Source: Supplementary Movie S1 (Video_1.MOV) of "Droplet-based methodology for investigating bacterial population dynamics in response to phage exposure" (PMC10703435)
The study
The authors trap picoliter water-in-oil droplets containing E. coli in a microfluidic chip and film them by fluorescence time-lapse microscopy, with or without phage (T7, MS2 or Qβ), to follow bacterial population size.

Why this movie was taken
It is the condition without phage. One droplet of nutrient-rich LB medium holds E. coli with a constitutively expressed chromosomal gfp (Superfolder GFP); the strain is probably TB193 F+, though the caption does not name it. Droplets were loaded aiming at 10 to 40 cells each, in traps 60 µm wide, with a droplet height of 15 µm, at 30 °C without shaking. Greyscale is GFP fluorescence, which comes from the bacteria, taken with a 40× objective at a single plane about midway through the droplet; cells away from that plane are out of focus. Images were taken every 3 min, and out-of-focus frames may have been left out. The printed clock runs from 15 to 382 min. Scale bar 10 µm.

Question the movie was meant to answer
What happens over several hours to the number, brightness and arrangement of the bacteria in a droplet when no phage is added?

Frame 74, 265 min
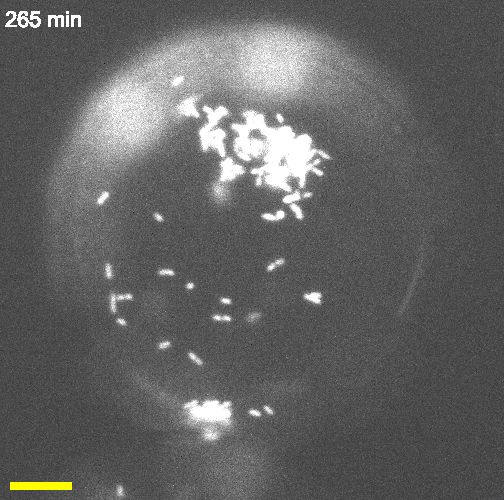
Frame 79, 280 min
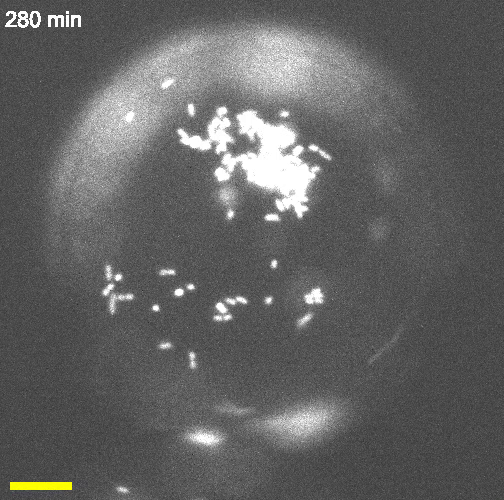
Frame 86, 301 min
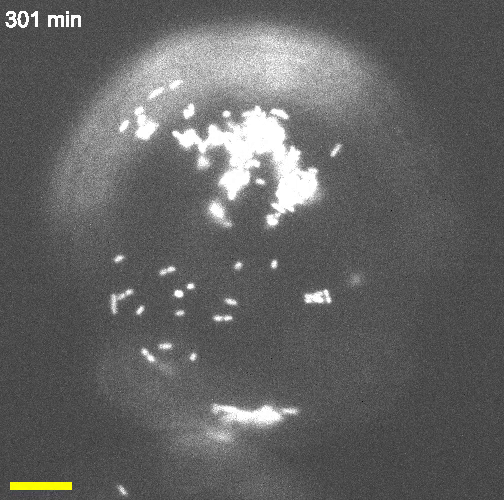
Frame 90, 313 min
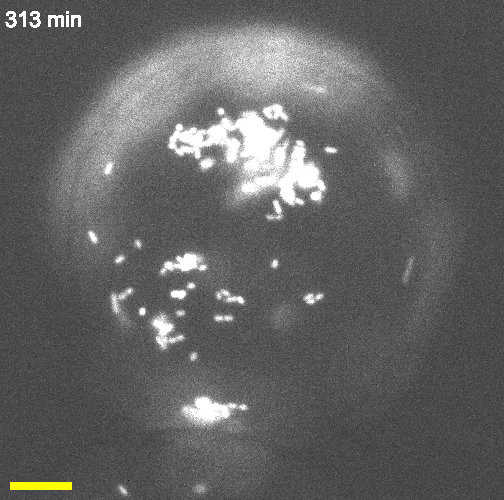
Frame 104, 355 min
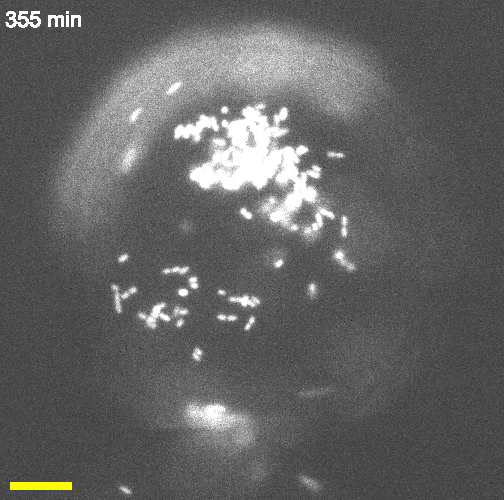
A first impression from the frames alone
A parallel pair of fixed residents keeps its place and orientation for about two hours without forming a microcolony. Seen: from about 256 min to 382 min two parallel bodies recur side by side at the same place (clear at 265, 280, 313, 322, 343, 352, 361 and 370 min), with brief visitors and blurred frames. Each sometimes shows a midcell gap, but neither builds a lasting cluster. Known: at the earlier summed-GFP doubling time of about 50 min, a growing cell would have passed about two doublings. Inference: this is a single-cell check on the GFP plateau that clump saturation does not affect. Either these cells nearly stopped growing, or each released its daughters while keeping one cell at the same angle. The unchanged spacing and angle also suggest attachment along the body, not by one pole.

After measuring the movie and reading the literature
One stuck bacterial pair nearly stops growing
In one droplet without phage, one stuck bacterial pair barely lengthened and was not seen to divide for about two hours after the droplet's fluorescence levelled off, while three of five measured residents still lengthened slowly, as expected for a culture running down.

The question is whether two rods fixed in a phage-free droplet stopped growing, or kept growing and shed daughters. Cause, septation and viability cannot be tested here, and there is no second phage-free movie.

The lower body is real and nearly constant. From 253 to 379 min it is a two-lobed object with a midcell dip. In the 32 of 44 frames judged clean, its lobes are 1.51 +/- 0.05 um apart and its flux varies by 4%. Length rises 8% in 111 min (n = 27); a weaker fit suggests about 15%. A 50-min doubling would give 4.7-fold, and the 141 min measured earlier in this droplet 1.7-fold. No halving was seen. Repeated growth and release at this site is therefore unlikely, though images are at least 3 min apart and visitors hide some frames.

The upper rod is different. It shifted about 2 um before frame 80, its identity is uncertain in frames 76-79, and it lengthened by about a third. A satellite cell stays beside it and a third body touches the lower pair at the end. So 'both unchanged' is too strong, although no large microcolony forms.

Growth is detected where it can be seen. Resident V lengthened 30% from 175 to 229 min. Resident F fell from about 2.8 to 1.4 um between frames 82 and 83, with a small body beside it just before: probably division with one daughter lost. The reader's second alternative thus happens next door. Of five residents measured in the plateau period, three still lengthened (doubling about 200-355 min), the lower pair barely did, and E did not detectably. Slowed, not stopped, describes most of them.

The timing fits entry into stationary phase: image signal levels off near 226 min, and Figures 2A and 4 plot the population plateau. I did not reproduce the reader's 50-min doubling; whole-image signal doubled in about 90 min between 87 and 172 min. A dead or dormant pair is not excluded.

Attachment along the body is not supported. The right lobe jitters more vertically than the left (4.0-fold raw, 1.8-fold detrended), and in one frame (87) the body appears swung about its left end. Anchoring near one end is an inference.

All four other movies contain phage. Cessation of E. coli growth and division in stationary phase is published (PMC2377270), as is the fall in constricting cells (PMC12706056). What is left is one single-pair trace, in one droplet, of an expected slowdown.

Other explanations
1. Growth with release of daughters while one cell is kept: 5% for the lower body. For: F apparently did it (f82-83), and V to E (f62-63) looks similar. Against: no sawtooth in separation or flux over 32 frames. Images are at least 3 min apart and 12 frames were excluded.
2. Different cells replacing each other: 5%. For: visitors or defocus hide the site at f75, 79, 84, 87, 91, 95, 111; f87 itself could be another cell. Against: same separation, flux and left-end position before and after. For the upper rod, replacement in f76-79 is not excluded.
3. Dead, damaged or dormant pair, independent of the culture: 10%. For: it never grew appreciably once there, while 3 of 5 neighbours still lengthened; no viability marker. Against: it arrived only at f70 and its flux is steady.
4. Attachment along the body (first reader): disfavoured, not refuted. Right end jitters more than left (4.0-fold raw, 1.8-fold detrended), and one frame (f87) suggests a swing about the left end. Out-of-plane tilt was not measured.
5. Artefact: rejected for repeated frames (consecutive frames all differ) and saturation. Drift is shared by sites.

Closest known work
Nearest: PMC2377270 (passages opened). GFP dilution shows E. coli slowing on entry to stationary phase, then growth and division ceasing uniformly. Same: slowdown and arrest in batch. Differs: flow cytometry of flask populations; no tracked attached cell. Left as new: only a single-pair trace in one droplet.
PMC12706056 (passages opened): smaller cells and fewer constricting cells through the transition phase. Same: slowing, short cells. Differs: mainly snapshots and other devices; the passages read do not describe a lasting midcell dip in one tracked pair.
PMC11263347 (passages opened): attached E. coli under flow include non-dividers. Differs: shear-driven in flowing medium.
PMC9719910 (abstract only): growth slows on transition to spent medium.
PMC10703435 (source, opened): population plateau.

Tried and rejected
- One elongated-Gaussian fit for residents: poor for the two-lobed body and led astray by visitors. It gave the larger late lengthening (about 15%), reported above.
- First length tracker failed for V and K; V recovered with looser width limits, K dropped.
- Frames f75, 79, 84, 87, 91, 95, 100, 101, 105, 109, 111, 113 left out of the pair statistics by inspection. The length trace used its own automatic limits (27 points), including the 3.35 um ceiling.
- Whole-image signal as a cell count: saturated and focus-dependent; used only for timing.
- Residents in S5: none stable in sampled frames; not a quantified negative.
- Six literature searches: no tracked resident cells in droplets seen in the listed titles.

